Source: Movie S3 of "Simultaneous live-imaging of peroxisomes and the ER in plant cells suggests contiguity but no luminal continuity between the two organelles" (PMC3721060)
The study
The authors image peroxisomes and the ER at the same time in living Arabidopsis thaliana seedlings carrying two fluorescent markers, in wild type and in apm1/drp3a mutants, and ask how the two organelles relate in space and in motion.

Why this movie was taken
In the apm1-1 mutant, peroxisomes do not divide efficiently and are abnormally elongated, so a longer stretch of each can be compared with the ER than with the small round wild-type ones. Living hypocotyl cells are filmed by confocal microscopy. Red is RFP in the ER lumen; green is GFP-PTS1 in the peroxisome matrix. Three panels, left to right: red, green, merge. The caption gives 120 images about 3 s apart, played over 50 s; the file holds more frames than that, so consecutive frames may be repeats or blends. No clock or scale bar is visible in the frames supplied.

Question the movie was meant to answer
How do the shape, position and movement of the elongated peroxisomes compare with those of the surrounding ER over time?

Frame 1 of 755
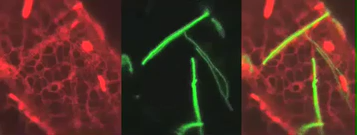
These are the outer layers of cytoplasm in a living hypocotyl cell, where ER and peroxisomes share a thin space between the vacuole and the cell wall. From other work, the ER here is a network of tubules and flat cisternae that actin and class XI myosins continually remodel, and peroxisomes travel on the same actomyosin system (PMC4033215). Peroxisomes import PTS1 proteins into their matrix and normally divide when DRP3A, a dynamin-related GTPase, helps pinch the membrane. In apm1-1 that scission is impaired, so growing peroxisomes stay joined as tubules, long enough to test whether their shape and motion follow the ER.

In this cell, the luminal RFP outlines an intact polygonal ER mesh with three-way junctions; the bright, rod-like swellings are probably ER bodies, common in Arabidopsis seedlings (PMC3947992). GFP-PTS1 fills two long, thick peroxisomes that each span many ER meshes. The upper one lies along a denser band of ER. The upright part of the lower one lies along a fainter ER strand rather than over empty mesh, although some GFP spilling into the RFP signal could add to that line. Fine, dim strands run from beside the upper peroxisome, separate and meet again near their far end; they are probably thin peroxisomal extensions holding little matrix, and no ER tubule clearly matches their course. A single frame shows proximity, not attachment; shared movement would be stronger evidence.

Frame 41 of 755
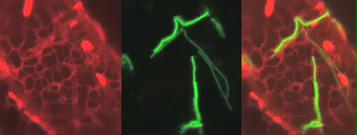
The upper peroxisome is buckling: its free end is drawn toward the other end, which stays fixed near the cell edge, so the tubule between them folds into a sharp kink that pushes out sideways. Over roughly 19 s, estimated from the caption, the kink grows quickly and then nearly stops as the free end halts, and a second bend forms nearer that end. The peroxisome is therefore flexible and probably held at the cell edge while actomyosin, or ER moving with it, pulls elsewhere along it; the frames cannot tell these apart.

The ER changes in the same place, its dense band loosening into separate strands, while many meshes farther away persist. That fits coupled movement but not who leads. The lower peroxisome only becomes slightly wavy, so the force is local.

The fine strand stays behind as the kink moves off, and a dim thread is exposed beside the free end. I earlier suggested an extension of this peroxisome; a separate, thin peroxisome running alongside now seems as likely.

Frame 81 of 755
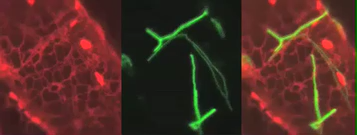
The upper peroxisome's slack shifts from its first kink to the second bend, which a new, mainly local force probably draws out. Over about 19 s the sharp kink flattens while an arm of full thickness springs from that bend and lengthens, fast at first and then slowly; both ends barely move. That trade suggests the tubule is folding into a narrow hairpin too tight to resolve, though a true branch growing out remains possible.

The lower peroxisome sends out a similar arm at its folded base as the limb on the opposite side shortens, so existing tubule is probably being dragged round rather than made. Its far tip stays nearly still. Actomyosin pulling at single points, directly or through the ER, would explain both.

The ER strands run roughly parallel to the straightened peroxisome, but no ER tubule clearly tracks either arm. The thin thread now reads as one continuous strand reaching past the peroxisome's free end, favouring a separate peroxisome.

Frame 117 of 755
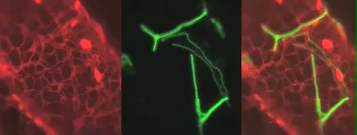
The lower peroxisome is being unfolded by a pull on its arm, which draws in slack already stored in the organelle. Over about 17 s the arm lengthens fairly steadily while the folded base tightens into a V. The thick part of the upright limb shortens toward that base, leaving the far tip still. That thick part is probably two parallel tubules, one feeding round the bend, which strengthens the case for dragging over growth.

The thin strands slide in opposite directions: one end withdraws past the upper peroxisome's free end, while another emerges and advances toward it. They may be limbs of one folded thin peroxisome, or two peroxisomes. The withdrawal confirms that this strand moves independently of the thick peroxisome, against my first reading of an extension.

The upper peroxisome's junction shifts outward as its free limb swings and shortens. Nearby ER opens into clearer polygons, but much of the mesh around the lower peroxisome persists as its arm crosses, arguing against bulk ER flow carrying it. Local ER contacts or direct actomyosin pulling remain possible.

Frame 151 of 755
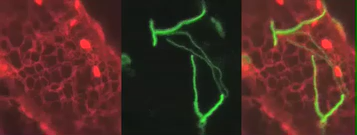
The lower peroxisome has lost the pull on its arm. Over about 16 s the arm stops lengthening, its tip curls back into a hook and then straightens slightly short of its earlier reach. The upright limb goes from taut to wavy while its far end stays put, as expected of a flexible tubule after tension drops, perhaps because a motor or ER contact let go. Its thick lower part has narrowed, consistent with the doubled tubule having fed into the arm.

The upper peroxisome also slackens: its shaft becomes sinuous, and its free limb shortens and swings, slowly and then quickly, until the Y becomes a T. At the cell edge, what looked like a fixed end rounds into a bend, and a continuation rising away from the bend brightens as it leaves the focus and the field. The tubule therefore probably carries on past the edge, so the place I called its held end may only be where it turns out of view.

The thin strands now appear joined by a rounded turn at their far end. As one withdraws beside the upper peroxisome, the other advances and then stalls, favouring one folded peroxisome sliding along its own path.

Some ER polygons near the upper peroxisome rearrange, but none clearly mirrors the limb's swing, so the ER still cannot be identified as the driver.

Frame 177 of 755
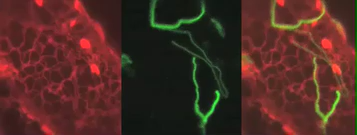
The upper peroxisome's T opens into a single sharp bend, probably because a sudden pull unfolds its stored slack. Within about one 3-s sampling interval the free limb disappears and the opposite arm, still full thickness, jumps outward; the arm then advances in further steps and leaves the field about 6 s after the limb vanished, after which the new shape barely shifts. This is too fast for growth by matrix import, and losing the three-way junction supports a folded tubule over a fixed branch, although a crossbar sliding along the shaft is not excluded. At the cell edge the shaft still curves away out of view, so whether it is anchored there cannot be seen.

The lower peroxisome stays slack: its arm bows inward and its upright limb grows wavier. That limb's far end now slips slightly toward the base, so its anchorage is not rigid. The thin strand that had advanced now retreats, showing that its sliding is reversible.

Most ER polygons persist, with only modest local rearrangement and no comparable jump. Bulk ER flow therefore cannot easily explain the rapid unfolding, but a small ER contact or direct actomyosin pulling could.

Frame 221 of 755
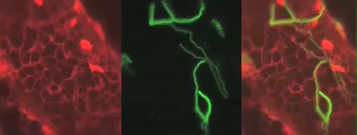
Single-point pulls return, folding both thick peroxisomes afresh. Over roughly 20 s, the upper peroxisome's shallow bend draws out a full-thickness arm that lengthens to the field edge while the shaft beside it straightens, consistent with redistributed slack rather than growth.

The lower peroxisome's upright limb curves at its far end until it reaches the thin strands' crossing, so that end is mobile; perhaps it has been captured by the same actin track or ER tubule. Its arm first bends outward, then becomes a Y as the outer tip withdraws and a new limb extends inward, and finally a single limb swings across to the upright one. This trade within a few sampling intervals strengthens the case for a folding, unfolding tubule, although frame blending could exaggerate the Y. The closed outline shows overlap, not fusion.

The shorter thin strand keeps retreating. A dense ER patch nearby opens into a rounded ring, but no ER tubule visibly follows the swinging arm, so any ER coupling must be local.

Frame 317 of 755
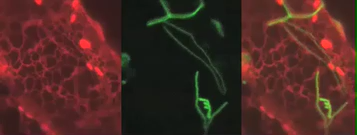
Brief contacts let go and the pulls switch to new points. Over roughly 46 s, the lower peroxisome's upright limb leaves the thin strands' crossing within about 8 s and shortens toward its base, so any capture there was transient. The limb turns wavy, then straightens again as a new arm shoots outward from the base. The opposite side of the outline meanwhile crumples into tight zigzags, probably buckling of a flexible tubule pushed together, although motion during scanning could exaggerate them.

The upper peroxisome withdraws its outer arm, and the adjoining shaft thickens, then thins as it tilts. This again fits folding and sliding, but a three-way junction persists.

The shorter thin limb first shifts toward its neighbour, then reverses and advances steadily to the upper peroxisome, while the shared turn recedes only slightly. Faint ER strands now run roughly parallel to this route, which suggests a shared track. Elsewhere much of the mesh persists, and no ER tubule visibly mirrors the new arm or the zigzag.

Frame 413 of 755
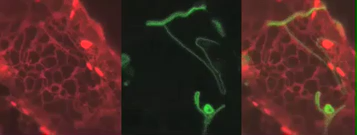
Pulling gives way to slack, and the long peroxisomes fold and coil. Over about 46 s, the lower peroxisome's zigzag packs within roughly 23 s into a compact, ring-like knot that then persists. It was therefore real folding rather than mainly motion during scanning. The upright limb hooks at its tip, bends, then suddenly shortens as two parallel tubules with a narrow gap between them. This resolved hairpin is the clearest evidence yet that folding can shorten and thicken a limb without loss of membrane.

The upper peroxisome keeps its Y until its side arm collapses to a stub and disappears within about 15 s, leaving a wavy, unbranched shaft. That again favours redistributed slack over a fixed branch.

The thin peroxisome's two limbs exchange roles. The limb nearer the cell edge, until now the longer one, leaves the upper peroxisome, withdraws, crinkles and doubles back near an ER body, becoming the shorter. The limb that had recently advanced stays against the upper shaft, and the shared turn barely moves. The parallel ER strands beside that steadier limb also persist, consistent with a shared path. ER polygons shift and become clearer, but none visibly coils with the knot, so any coupling there is probably local.

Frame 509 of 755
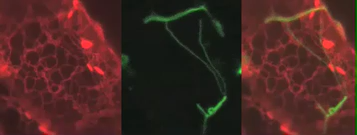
The lower peroxisome is being pulled out of its coil, so its knot was reversible folding. Over about 46 s, its hairpin limb first shortens to a small loop, collapses sideways and then straightens as a thin single limb. In the second half, the knot stretches and shrinks while the opposite arm thickens and advances, as expected if coiled tubule feeds into that arm as a tight double strand. The arm's tip reaches the turn of the thin peroxisome, perhaps along a shared actin or ER track, but touching does not prove attachment.

The thin peroxisome's hooked limb opens and extends to near the upper peroxisome, then stalls; its other limb and turn barely move, so unfolding can supply the length. The upper peroxisome straightens, and its outer end advances and then withdraws.

The ER strands beside the longer thin limb become less continuous while the limb persists, weakening the shared-path idea. An ER body also glides steadily out of view past largely persistent polygons, so transport is local rather than bulk flow.

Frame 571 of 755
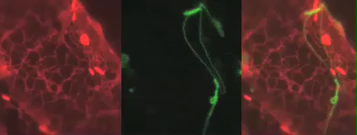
Slack now spreads through the upper peroxisome, which folds toward the cell edge. Over roughly 30 s its outer end withdraws while the shaft zigzags. A side arm appears and reaches the field edge, then disappears within about 5 s. The short, thick, bright bar left behind is probably tubule folded too tightly to resolve.

The thin longer limb had already been resting against this shaft, well short of its outer end. The outer end withdraws as far as that contact, and the limb's tip then travels with it toward the cell edge while the limb bows and the rounded turn stays nearly still. I earlier called the thin strand independent; this co-movement now makes a matrix-poor extension or a physical link plausible again. The shorter limb resumes advancing and meets the shaft near the cell edge.

The lower peroxisome's side limb shrinks to nothing within about 8 s, and its wavy base then straightens. Its arm swings away from the thin turn without dragging it, so their contact was not firm attachment. The small ring persists, so uncoiling remains incomplete.

An ER body glides along the opposite margin while others barely move. Faint ER strands may parallel the bowed limb, but most of the mesh neither contracts nor swings with the thick peroxisomes.

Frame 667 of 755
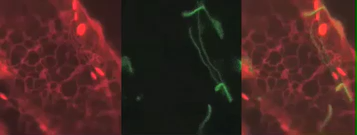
The lower peroxisome pulls apart into two separately moving pieces, so an elongated apm1-1 peroxisome may still divide under tension. Over roughly 46 s, it first barely changes; its leading arm then thins and reaches the thin peroxisome's turn. Within the next 10 s or so, the ring opens, two tips lie side by side for a few seconds, and a gap appears between them. One piece bends into a hook and moves outward as the other's free end recoils, widening the gap. Residual scission is possible, but two interlocked peroxisomes letting go, or a link too thin to detect, remain plausible; the overlapping tips would fit either.

The thin bowed limb swings back toward its neighbour, leaves the upper peroxisome and withdraws, so any link suggested by their earlier co-movement was temporary. Its turn also recedes. The upper peroxisome's thick bar relaxes into a thinner single shaft, confirming that it was folded tubule.

Wavy ER strands follow the thin limbs' shifting course for much of the interval, reviving local ER coupling. Bleed-through is unlikely to explain this match, because RFP along the thin limbs is stronger than in the first minute although their GFP is no brighter. Most polygons persist through the separation.

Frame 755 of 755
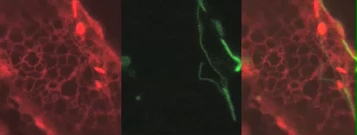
The upper peroxisome withdraws from the open cytoplasm, and a different length of tubule then comes up the cell margin from the other direction. The upper limb shortens toward the bend at the cell edge and is gone about 26 s into this 42-s interval. Only then does a bright tubule enter from the far end of the visible margin and advance toward that bend, covering the gap within about 11 s; the line of signal briefly runs the whole way and then breaks from view near the bend. Its approach from the opposite side, and its greater brightness than the faded tubules already in view, fit a second peroxisome better than the first one sliding along the margin, though a returning part of the same organelle is not excluded.

The lower peroxisome's hooked piece straightens and slides outward, while its partner withdraws from view. Their continued separation fits scission or disentangling equally well.

The thin peroxisome's shorter limb kinks and swings into an angular path, while its other limb shifts less. That angle resembles a polygon's edges, and RFP is now clearly stronger along the thin limbs than beside them although their GFP is as dim as ever. Local ER guidance is therefore more likely, but no matching ER swing is clear. Most polygons persist, so these long peroxisomes seem to move against a slower ER mesh, perhaps through transient contacts or direct actomyosin pulling.

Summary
Long apm1-1 peroxisomes behave here as flexible tubules, pulled at shifting points through a thin cortical layer shared with the ER mesh. Times are estimated from the caption's 3-s interval. By 20 s the upper peroxisome buckled, and by 40 s both thick peroxisomes bore arms. At about 75 s the upper one's T lost its free limb within roughly one sampling interval, too fast for growth, and its arm left the field about 6 s later. Between 105 and 200 s the lower one folded, zigzagged and packed into a ring-like knot, where a resolved hairpin showed that folding can shorten and thicken a limb. The knot partly unwound by 240 s, and by about 310 s the peroxisome had separated into two independently moving pieces. A thin peroxisome slid back and forth alongside, one of its limbs resting against the upper shaft from about 150 to 310 s. The upper peroxisome left the open cytoplasm by about 345 s, just before another bright tubule came up the cell margin toward it. The ER remodelled gradually, and most polygons persisted from sample to sample. Actomyosin probably supplied the pulls, directly or through local ER contacts.

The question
The movie answers partly. In shape, the thick peroxisomes span several ER meshes instead of outlining single polygons, yet RFP is stronger along them than beside them: the upper one starts on an ER band and the lower one's upright part on an ER strand (frames 1, 117, 177). GFP spilling into the RFP signal may explain part of this, but not the band that stayed for about 50 s after much of the upper peroxisome had folded away (frames 1–101). Thin limbs show no ER match early (41–117), then run along ER strands (177–221, 571–755) without any rise in their GFP, so that alignment is real. In movement, peroxisomes fold and swing within seconds while the mesh stays largely alike over 20 s and changes over minutes (177, 221, 413), and new arms do not at once carry ER with them (81–101, 157–165). This argues against bulk ER flow but leaves local coupling open. Overlap proves neither attachment nor a shared lumen, and the force source was unlabelled.

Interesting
The lower peroxisome separated after its arm thinned and its ring opened (frames 571–667). Tension might complete residual scission, or two entangled peroxisomes may have disengaged. A companion movie of the same mutant also shows a long tubule parting into two. Separation is fairly certain; its mechanism is not. A peroxisomal membrane marker, photobleaching for matrix continuity beforehand, and actin or myosin inhibition would test this.

The thin peroxisome stayed dimmer than its thick neighbours, but the gap narrowed from over fourfold to under threefold as the thick ones faded, probably in part by bleaching. It could have a narrower lumen, import less matrix protein, or be a matrix-poor extension. The difference is clear, but its cause and any connection are uncertain. Photobleaching would test continuity; a membrane marker and electron microscopy would measure diameter.

A small, thick-walled ER ring stays at nearly the same place almost throughout (including frames 1, 221, 509 and 755) while surrounding polygons change. It could mark an anchor to the plasma membrane, as proposed for persistent plant ER structures (PMC4033215). I am fairly sure it is the same ring and unsure that it is anchored. Co-imaging VAP27-1 or NET3C, known at plant ER–plasma membrane contacts (PMC5100027), would test this.

